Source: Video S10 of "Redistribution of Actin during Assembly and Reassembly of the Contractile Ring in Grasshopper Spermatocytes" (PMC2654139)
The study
The authors use micromanipulation and live imaging of labelled actin in dividing grasshopper (Melanopus femurrubrum, spelling as in the paper) spermatocytes, flattened in primary culture, to ask how actin is redistributed in relation to the contractile ring during cytokinesis.

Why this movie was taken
It follows one actin filament or cable close to the furrow. The living cell was microinjected with trace Alexa 488-phalloidin (green, actin filaments) and Qdot 655-phalloidin (red, sparse photostable speckles serving as reference points along filaments). Spindle microtubules are unlabelled; mitochondria associated with them autofluoresce green. This is a small single-panel region of interest from a larger midplane movie of a cell during furrow ingression (Video S7). The cleavage furrow is at the left side. The added white arrow tracks two Qdots on the filament. 13 frames, 75 by 30 pixels; the frame interval is not stated for this file and no clock or scale bar is seen in the frames supplied.

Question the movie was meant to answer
Does the speckled filament move relative to the furrow, in which direction, and does the spacing of its speckles change?

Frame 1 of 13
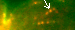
A grasshopper spermatocyte is dividing, and its cleavage furrow is ingressing. A contractile ring of actin and, as known from other animal cells, myosin II constricts beneath the membrane at the equator, while spindle microtubules, unlabelled here, help specify where the ring forms. Actin for the ring could assemble on site, or existing filaments could be carried in along the cortex or from the spindle region. The experiment tests the second route: Alexa 488-phalloidin reports filaments in bulk, and the sparse Qdot-phalloidin marks fixed points along them. If a filament is transported intact, its speckles should move together at constant spacing; sliding between filaments in a cable, stretching or buckling would change that spacing.

Actin is already concentrated at the furrow, where both phalloidin labels are far stronger than in the neighbouring cytoplasm. Away from it, the diffuse Alexa signal resolves no clear filament, and mitochondrial autofluorescence may contribute to it. The arrowed Qdots belong to a short, curved row of about four, well separated from the furrow, and a second row lies nearby, roughly pointing toward it. Such alignment suggests speckles sharing a filament or cable, probably a slack or bent one in the arrowed case, but only coordinated movement can support that. One frame cannot yet show any direction of transport.

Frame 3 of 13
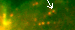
The arrowed pair of Qdots is moving away from the furrow, so at this stage the filament is not being drawn into the ring. Both Qdots shift outward in each of the two steps, by about three pixels in all, while their spacing holds to within roughly a pixel. This fits one intact filament or cable carried as a unit, with no resolvable stretching or sliding. The second row stays nearly still, shifting by less than a pixel and keeping its order and spacing, and the furrow's dense actin also stays in place, so the whole cell did not simply drift.

The force is probably local: transport along an unlabelled microtubule, myosin pulling or a local cytoplasmic flow could each produce it. The two fainter Qdots beyond the pair have dropped out, perhaps by blinking or leaving focus, so the bend I inferred from that row is now less certain.

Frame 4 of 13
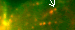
The filament carrying the arrowed Qdots keeps moving away from the furrow, and its step is larger. Both Qdots advance about two and a half pixels, roughly as much as in the previous two steps combined, while their spacing holds to within a fraction of a pixel. The displacement runs roughly along the line joining them with some sideways drift, which suits a stretch of filament pulled or carried mostly lengthwise.

The second row, nearly still before, now also shifts outward by about one pixel with its order and spacing kept. Speckles nearer the furrow and the ring's dense actin show no matching shift, so whole-cell drift remains unlikely. Two rows moving the same way at different speeds could reflect separate transport along microtubules or an uneven cytoplasmic flow.

A faint, blurred speckle trailing the pair advances much less, widening the gap. If it belongs to the same cable, filaments may be sliding or slack straightening there, but it is too dim to be sure.

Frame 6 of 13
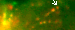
The arrowed filament or cable is still travelling away from the furrow, more slowly than in the last step. Over two steps both Qdots move about two and a half pixels, and their spacing stays near five pixels, within half a pixel. The faint speckle trailing them, now a clearer streak in line with the pair, keeps pace. This corrects my earlier hint of sliding or straightening: that gap is no longer widening, so the three probably ride on one cable, carried as a unit.

The second row makes no lasting outward progress, so its earlier shift was not sustained. It moves sideways by about a pixel and a half, and the furrow's actin shifts slightly the same way, so part of the pair's sideways motion is probably shared drift; its outward motion is not. Such selectivity favours a cable-specific pull, perhaps along a microtubule or by myosin, over broad flow, though narrow flow remains possible. A lone speckle roughly in line behind the streak also moves outward and may mark more of this cable.

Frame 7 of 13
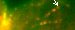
The arrowed filament or cable has nearly paused. Its Qdots shift outward by less than a pixel and keep a spacing of about five pixels, and the trailing streak follows at nearly the same pace. Some of the second row edges outward almost as far, so this step alone does not show selective transport. Together with the earlier steps, it suggests intermittent movement, as expected if the cable binds and releases a motor or microtubule, or if a local flow fluctuates.

The streak now looks more like two neighbouring Qdots, making four in a nearly straight line. This strengthens the case for one cable held fairly straight, with no visible buckling as it slows.

Beside the furrow, a large, blurred Qdot-rich patch disappears in one step while the ring's dense actin stays in place. Blinking, or a clump leaving focus, could explain that; with no visible path into the ring, it is not evidence of actin delivery.

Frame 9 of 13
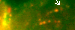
The arrowed cable resumes moving away from the furrow after its near-pause. Its brighter Qdot advances by about a fifth and then about a third of the pair's spacing, and the outer Qdot, almost lost midway, reappears at close to the earlier spacing, so blinking or brief defocus is likelier than detachment. The cable also turns: its leading part now points more directly away from the furrow while the trailing Qdots still lie at a steeper angle. It is probably bending gently along a curved track or turning in uneven flow, without measurable stretching.

The lone speckle behind moves outward by a similar total but veers the other way, toward the second row, and no longer lies in line with the cable, so it probably belongs to something else. Meanwhile the second row slips slightly toward the furrow. That opposed motion weakens uniform flow or drift and favours a local pull, although the lone speckle's outward movement keeps a narrow flow possible.

A Qdot-rich patch reappears beside the furrow in one step, fitting blinking or refocusing; the ring's dense actin stays put.

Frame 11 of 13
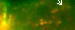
The cable is now moving away from the furrow in its fastest visible spell. Its trailing two Qdots, which have brightened, advance by slightly more than their own separation in the first step and about two-thirds of it in the next, with no clear sign of bunching. The earlier slowing was therefore a pause rather than the end of transport, which fits an intermittent motor-driven pull or pulsed local flow.

The spacing test is much weaker at the cable's leading end. The bright Qdot has dimmed, and a faint speckle ahead could be either member of the arrowed pair. If it is the formerly bright one, its gap to the trailing Qdots has widened by nearly a third; if it is the outer one, that gap has closed by over a quarter. The first is likelier, because the outer Qdot would have had to step back while the trailing Qdots surged outward. Slight straightening or sliding remains possible. Another faint speckle farther out was there before the cable arrived and has barely moved, so it need not be the pair's missing member.

The second row creeps outward only about a fifth as far. The lone speckle moves outward, then stalls beside that row's innermost Qdots while the cable continues, further evidence that it is not on this cable. The ring's actin remains in place while the nearby patch vanishes again, consistent with blinking or defocus.

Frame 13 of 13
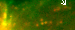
The cable keeps travelling away from the furrow, then slows again. Its trailing Qdots advance by most of their separation in the first step, then almost stop moving outward and swing sideways toward the cell's flank. The faint leading speckle, probably one of the arrowed Qdots, gains a similar distance over both steps, so the cable still moves broadly together.

A second leading speckle lies beyond it at about the pair's earlier spacing. It could be the outer arrowed Qdot, but a slow, faint speckle has occupied almost the same place since before the cable approached, so the match does not prove that the pair is intact. The gap behind the leading speckle closes only slightly and, if that speckle is the formerly bright Qdot, stays wider than before the fast spell. The trailing Qdots also appear to drift slightly apart, though they are dim. Slight straightening or sliding therefore remains possible.

The second row creeps outward a little and then stops, with its order preserved, so a small shared drift or flow may contribute, but not enough to explain the cable's movement.

Across the movie, the cable therefore moves intermittently away from the furrow, and the arrowed pair travels as a unit for as long as both members can be identified. A motor-driven pull, probably along unlabelled microtubules, remains a candidate, but localised flow is not excluded. The ring's actin stays in place, and this cable is not seen feeding it.

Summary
The grasshopper spermatocyte cleaves by constricting an actin ring, which could be built from new or imported filaments. Here, with the frame interval unknown, Qdot-phalloidin reports one actin cable travelling away from the furrow. The arrowed pair moves in frames 1–4, with its larger step at 4, slows in 5–6, nearly pauses at 7 and resumes in 8–9. Two trailing Qdots, resolved by frame 7, then show the fastest spell around 10–12 and slowing by 13, while the cable turns to point more directly away from the furrow. Its net outward travel is three to four times the pair's spacing, depending on which Qdot the faint leading speckle of frames 10–13 is. The neighbouring row moves outward by less than one such spacing, and the ring and the cell as a whole hardly move outward, so shared drift explains little. Dense actin remains at the furrow throughout. Intermittent, cable-specific movement suggests a local pull, probably by a motor working along an unlabelled microtubule or by myosin, but narrow cytoplasmic flow remains possible, and none of these is reported by the labels. No delivery into the ring is seen.

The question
The direction is answered clearly: the speckled cable moves away from the furrow. The wider movie from which this region was cut (Video S7) shows that "away" means into one daughter cell, broadly toward its pole and slanting toward its side cortex. This is not the only behaviour: in Video S8 a tracked pair moves toward the furrow instead. The spacing is answered for frames 1–9, where the arrowed pair keeps its separation to within about 15%, with no sustained stretching or compression. After that the bright Qdot dims, and a slow, unrelated speckle lies close to where the outer one should be, so the pair can no longer be identified with confidence. If the leading speckle is the formerly bright Qdot, its gap to the trailing Qdots is roughly a fifth wider in frames 10–13 than in 7–9, so slight straightening or sliding is possible. The mechanism is not answered.

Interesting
1. The cable appears to follow a path. At frame 13 its trailing Qdots lie close to the line the leading pair occupied at frame 9. This could mean guidance by a curved microtubule. Confidence: moderate to low. Test: label microtubules, then depolymerise them locally and see whether travel stops.

2. Transport is intermittent, with a near-pause at frame 7 and fast movement around 10–12. Motors may bind and release, or flow may pulse. Confidence: high for uneven movement, low for cause. Test: track inert particles beside the cable at known frame intervals, and compare inhibition of myosin II with that of microtubule motors.

3. Neighbouring rows behave differently. The second row's three inner Qdots keep their spacing nearly constant, yet travel only about a fifth as far. A lone speckle between the two moves outward from about frame 6, then stalls beside the second row, so it is probably on neither moving cable. The second row may be tethered or lack an active motor. Confidence: high for the difference, low for tethering. Test: sever the second row with a laser and watch whether it moves or recoils.

